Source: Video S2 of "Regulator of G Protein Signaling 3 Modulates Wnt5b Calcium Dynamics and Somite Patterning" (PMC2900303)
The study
The authors use antisense morpholinos in zebrafish embryos to ask what Rgs3, a member of a protein family that can speed the switching-off of G proteins, does in Wnt5b signalling, in body patterning and in calcium signalling.

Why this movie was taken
It is the rgs3 knockdown case (splice-blocking morpholino, according to the related figure), to be compared with wild-type, rescued and wnt5b knockdown embryos. The embryo was injected with the calcium dye Fura-2 and mounted in a dorsal posterior view, with imaging focused on the developing somites and tailbud. Each frame is a single-panel widefield ratio image (340/380 nm excitation) in pseudocolour: blue is low calcium, yellow/red is high. Related stills are from the 5, 7 and 10 somite stages. Image pairs were taken every 15 s over a stated two hours; the file has only 128 frames, so the real time per frame is uncertain. No clock, scale bar or labels are visible in the frames seen.

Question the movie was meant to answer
Where, when and how does calcium change in the trunk and tail region of an embryo with reduced Rgs3 during somite formation?

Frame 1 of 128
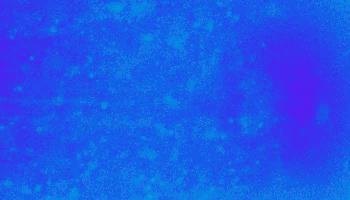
The trunk and tailbud of this early-somite zebrafish embryo are almost entirely at resting calcium. Presomitic mesoderm flanks the midline and normally segments into somites from front to back, while the tailbud supplies new cells behind it.

In zebrafish, Wnt5b acting through Frizzled receptors can engage G proteins and phospholipase C. The resulting IP3 opens ER calcium channels, and pumps then clear the calcium, so cells produce brief transients. Rgs3 would be expected to speed GTP hydrolysis on Gα subunits and so limit each signal. Its knockdown tests whether that brake shapes calcium activity: release could become larger, longer or more frequent, or it could falter if signalling needs rapid resetting.

At this moment the Fura-2 ratio is low throughout, and no cell reaches the high end of the scale. Scattered spots, roughly cell-sized or small clusters, sit slightly above their neighbours on both sides of a faint streak that is probably the midline. They could be small calcium elevations or fixed differences in dye signal, which one frame cannot separate. The broad lowest-ratio zone, probably near the tailbud, may partly reflect tissue depth or background. Somite boundaries cannot be resolved, so I cannot yet assign these spots to mesoderm or to the overlying enveloping layer.

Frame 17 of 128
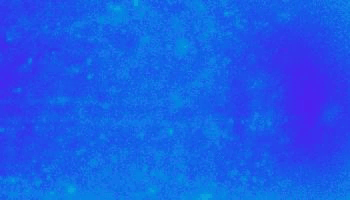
The knockdown embryo produces its first large calcium-like flash: at frame 16 one broad patch of flank tissue beside the tailbud jumps to near the middle of the scale, then is back at rest in frame 17. The patch spans about half the trunk's width, too much for one deep cell. Release in a group of cells, or in the enveloping layer or yolk layer and blurred by widefield imaging, could do this. A fluorescent particle present for one exposure could too, since the underlying cell pattern is partly hidden. Smaller one-frame rises come earlier: two weak patches flank the midline at the tailbud at frame 6, and a small lateral cluster rises at frame 15. Such fast on-and-off behaviour is what IP3-driven release would look like, but no front spreads from any of them.

Between flashes the trunk stays near resting calcium. Several patches beside the midline keep a slightly raised ratio throughout, which favours stable differences in dye signal or resting calcium there.

The tissue itself is moving. Spots far from the tailbud hardly shift, while those near it, and the low-ratio zone, move away from them. This graded displacement fits posterior axis extension, probably by cell rearrangement and convergence, since tissue growth contributes little in zebrafish (PMC7612712). Slight tilting could contribute.

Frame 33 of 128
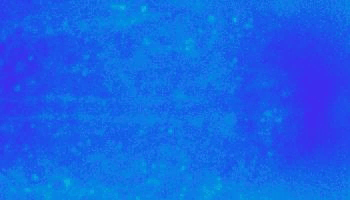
The tailbud of the knockdown embryo brightens for a single frame: at frame 23 two broad, weak patches flanking the midline rise together over the low-ratio zone and are gone at frame 24. They lie close to the pair that rose at frame 6, so the same tissue may release calcium repeatedly. The fine cell pattern stays visible through the rise, and no neighbouring area dips, so a shift of the low-ratio zone is unlikely. A rise in the tailbud, or in a layer over or under it, fits better. It is far weaker than the flash at frame 16, and a brief change in focus cannot be excluded.

Elsewhere calcium stays near rest. A few lateral, cell-sized spots become more distinct late in the interval, including one that appears and then persists, but their neighbours do not follow. The small spot beside the midline fades and returns within the noise. The older lateral patch and the cluster near the tailbud persist, favouring stable local differences there.

Two parallel streaks now run along the axis, refining the single midline streak I described first. They probably mark the edges of the notochord or the overlying neural tissue. Tailbud landmarks shift farther posteriorly and one flank shifts medially, consistent with continued extension, although tilt remains possible. No somite boundaries can be identified.

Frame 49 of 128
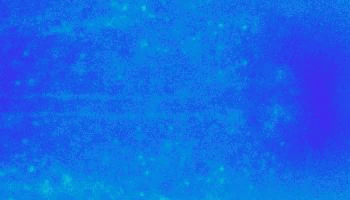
The knockdown embryo shows its largest flash at frame 40: a broad, oblique area covering one side of the tailbud and running out of view jumps to near the middle of the scale for one frame and is gone at frame 41. It is far larger than any single cell, so it would need many cells, or the yolk layer beneath them, to release calcium nearly together and clear it before the next frame. No wave front is caught before or after. The normal cell pattern disappears under it, so a fluorescent particle or bubble drifting over the embryo is a serious alternative, and one wavelength ratio cannot decide. At frame 49 a cell-sized patch near the tailbud, on the other side of the midline from the persistent cluster, rises weakly, which looks more like local release.

Otherwise calcium stays near rest. The small spot beside the midline and the lateral spots vary within the flicker of the recording.

Landmarks near the tailbud move farther posteriorly while anterior ones hold position, and lateral spots on one side move toward the midline. That combination fits convergence and extension, which non-canonical Wnt signalling helps control in zebrafish, and suggests these movements are not abolished here, although tilt could contribute. The paired axial streaks sharpen without obvious narrowing. Somite boundaries remain unresolved.

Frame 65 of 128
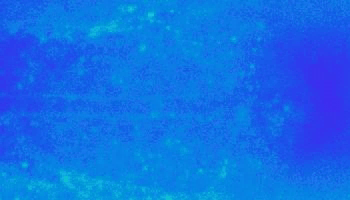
The same patch near the tailbud rises again: the cells that brightened at frame 49 are back at rest in the next frame, then rise once more at frame 53, stronger and over a wider area, and are quiet by frame 54. Repetition at one place argues against drifting debris and makes these the most convincing local calcium transients so far. They stay low on the scale and their neighbours do not follow.

A slower change also begins. The whole field has been creeping up in ratio since the start, but from about frame 57 the flanks pull ahead of the axial tissue. On one side a faint lateral band becomes distinct and persists; on the other, an already raised band becomes more continuous. Both stay in the low part of the scale, without a travelling front. Resting calcium may be drifting up there, but cells converging into view, focus or changing dye signal could produce the same bands, particularly as the axial streaks fade. Two small spots emerge along one streak, too weakly to call release.

Lateral landmarks now shift toward the midline from both sides, while the tailbud cluster moves posteriorly and an anterior spot moves the opposite way. Opposing movements are hard to get from simple drift, strengthening the case for ongoing convergence and extension.

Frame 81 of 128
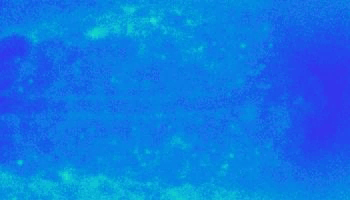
A wide region of the knockdown trunk lights up for one frame: at frame 79 the paraxial tissue on one side, with a weaker fringe across the midline, rises by a modest amount and is back to its former level at frame 80. The area is elongated along the axis and covers many cells. Individual spots remain visible inside it, so the tissue itself, or a layer just above or below it, probably rose, unlike the smoother flash at frame 40. Coordinated calcium release followed by fast clearance would fit, but a single frame shows no direction of spread, and a change in background light over part of the field could mimic it.

The slow gain along the flanks continues separately. Both lateral bands become broader and more continuous in small steps, one of them lengthening toward the tailbud from about frame 76, and they reach only the low-to-middle part of the scale. The rest of the trunk lifts slightly too, so part of this drift may not be calcium at all. The two streak spots weaken to near background.

Lateral spots near the tailbud move posteriorly and toward the midline, so convergence and extension probably continue. A rounded low-ratio area sharpens anteriorly on one side, but without a repeating series I would not call it a somite.

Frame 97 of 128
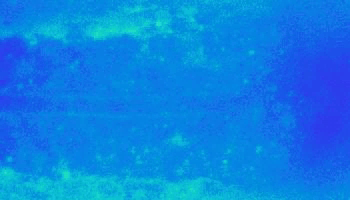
The flanks of the knockdown embryo keep gaining ratio, again as a tissue-wide drift rather than cell firing. On one side, separate patches merge into an almost continuous band, most clearly from about frame 92. The opposite band becomes more uniform, and both still end abruptly at the trunk margin. An edge that follows anatomy, with no front entering the paraxial tissue, suggests a distinct lateral tissue, or yolk beneath, with higher resting calcium or a different dye and background signal. It does not look like calcium release spreading between cells.

Near the tailbud, two cell-sized spots, one on each side of the midline, become distinct from about frames 86 to 89 and last to the end. They stay low on the scale and do not spike, so cells moving into focus could explain them.

Extension probably continues: a lateral tailbud spot moves posteriorly and medially, while an anterior flank spot moves the opposite way. One axial streak sharpens again, so its earlier softening was probably focus. No somite series is visible.

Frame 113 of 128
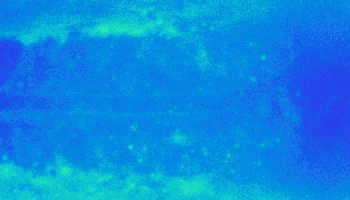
The flanks of the knockdown embryo keep their slow gain in ratio, and again no strong spike or wave crosses the mesoderm. One band fills in along its brightest stretch, while the other becomes higher in ratio along the opposite margin. Both remain in the middle of the scale or below, so drifting resting calcium or flank tissue coming into focus still fits better than IP3-driven firing.

The closest thing to a transient is a cell-sized spot on one axial streak. It is faint at frame 97, clearer at 100, then dims until it is diffuse by 113. That course could be a weak calcium rise, but streak spots have faded and returned before, and focus could do the same.

Two spots near the tailbud move posteriorly, one also medially, and the low-ratio edge retreats with them. The mid-trunk cluster stays in place and an anterior flank spot moves the other way, so the axis is probably still extending. No somite series is resolved.

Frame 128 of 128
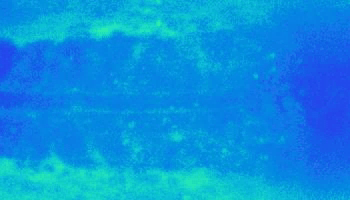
The knockdown trunk now shows a possible segmental pattern, while its cells produce no strong calcium spike or wave in this interval. On one flank, a second wedge of raised ratio sharpens between about frames 115 and 121 and persists, reaching toward the midline posterior to an older wedge. Low-ratio, rounded tissue lies between them, and the opposite margin is similarly scalloped. Such spacing suggests lateral somite edges with flank tissue or yolk signal showing through the furrows. The wedges do not pulse, so anatomy explains them better than IP3-driven release.

Both flank margins edge medially, one more clearly, while tailbud spots move posteriorly and the wedges shift slightly anteriorly, consistent with continuing convergence and extension. The axial streaks sharpen again, so focus may contribute.

Across the recording, Rgs3-depleted tissue is mostly quiet but not silent. One-frame rises came at frames 6, 15, 16, 23, 40, 49, 53 and 79, several near the tailbud, and none of similar size followed. Loss of a brake on G-protein signalling could permit large, irregular release, but the two strongest flashes may not be cellular. Whether this activity is abnormal depends on the wild-type and rescue embryos.

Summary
In zebrafish, Wnt5b can drive IP3-mediated calcium release from the ER, and Rgs3 would be expected to limit the G-protein step by speeding GTP hydrolysis. In this Rgs3 knockdown embryo, trunk and tailbud tissue is near resting calcium most of the time, broken by brief rises that each last one frame. Strong, broad flashes occur beside the tailbud at frame 16 and over one side of it at frame 40. Weaker ones flank the tailbud midline at frames 6 and 23, and a wide paraxial area rises at frame 79. Small patches rise at frame 15 and, twice at the same place near the tailbud, at frames 49 and 53. No travelling front is seen.

A slow change runs alongside. The ratio creeps up everywhere from the start, and from about frame 57 the flanks pull ahead, forming nearly continuous bands by frame 97 that strengthen to frame 128. Tailbud landmarks move posteriorly and flank margins move medially, consistent with convergence and extension. Possible somite edges appear at about frames 115–128. The sequence spans about 32 minutes if every 15-s pair was kept, or two hours if frames were skipped.

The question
The movie answers this partly. Where: brief rises cluster in and beside the tailbud, with one over the paraxial trunk; the slow gain is clearest along both flanks. When: the brief rises come irregularly between frames 6 and 79, with none of similar size later, while the flanks gain mainly after frame 57. How: each brief rise returns to rest by the next frame, within about 30 s, or about two minutes if frames were skipped; the flank gain is a tissue-wide drift that dye signal, depth, focus or yolk could explain. In the companion wild-type, rescue and wnt5b knockdown movies, the same search finds no broad flash as strong as those at frames 16, 40 and 79, and only weaker rises in wild type. That suggests irregular, oversized release after Rgs3 loss, but it is one embryo each and the two strongest flashes could be fluorescent particles. Event counts across many embryos are needed.

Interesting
1. The same patch near the tailbud rises at frames 49 and 53, and paired patches flank the tailbud midline at frames 6 and 23. Repetition in place suggests real calcium release by a few cells or a layer over or under them. Frames 16 and 40 hide the cell pattern, whereas it stays visible at frames 23 and 79, so the latter are the better candidates for tissue signals. Confidence is moderate for frames 49 and 53 and low for frames 16 and 40. Separate 340 and 380 nm images, or fast optical sections with a genetically encoded sensor, would test it.

2. The flank bands end sharply at the trunk margin (frames 97–128). Similar bands lie lateral to the trunk in the rescue and wnt5b knockdown movies, so they are probably lateral tissue or yolk with a different resting calcium or dye signal, not an Rgs3 effect. I am confident of the boundary, but less so of its cause. Ratio calibration and a calcium-insensitive dye would test it.

3. Wedges along one flank and scalloping opposite suggest that somites form here, during a stretch without large flashes (frames 115–128). The rescue movie shows clearer furrows beside the same kind of band, which supports this reading. Segment formation may therefore not need a large calcium rise at that moment. Confidence is low to moderate, because no full somite series is resolved. Simultaneous membrane and calcium imaging, with somite marker staining, would test it.

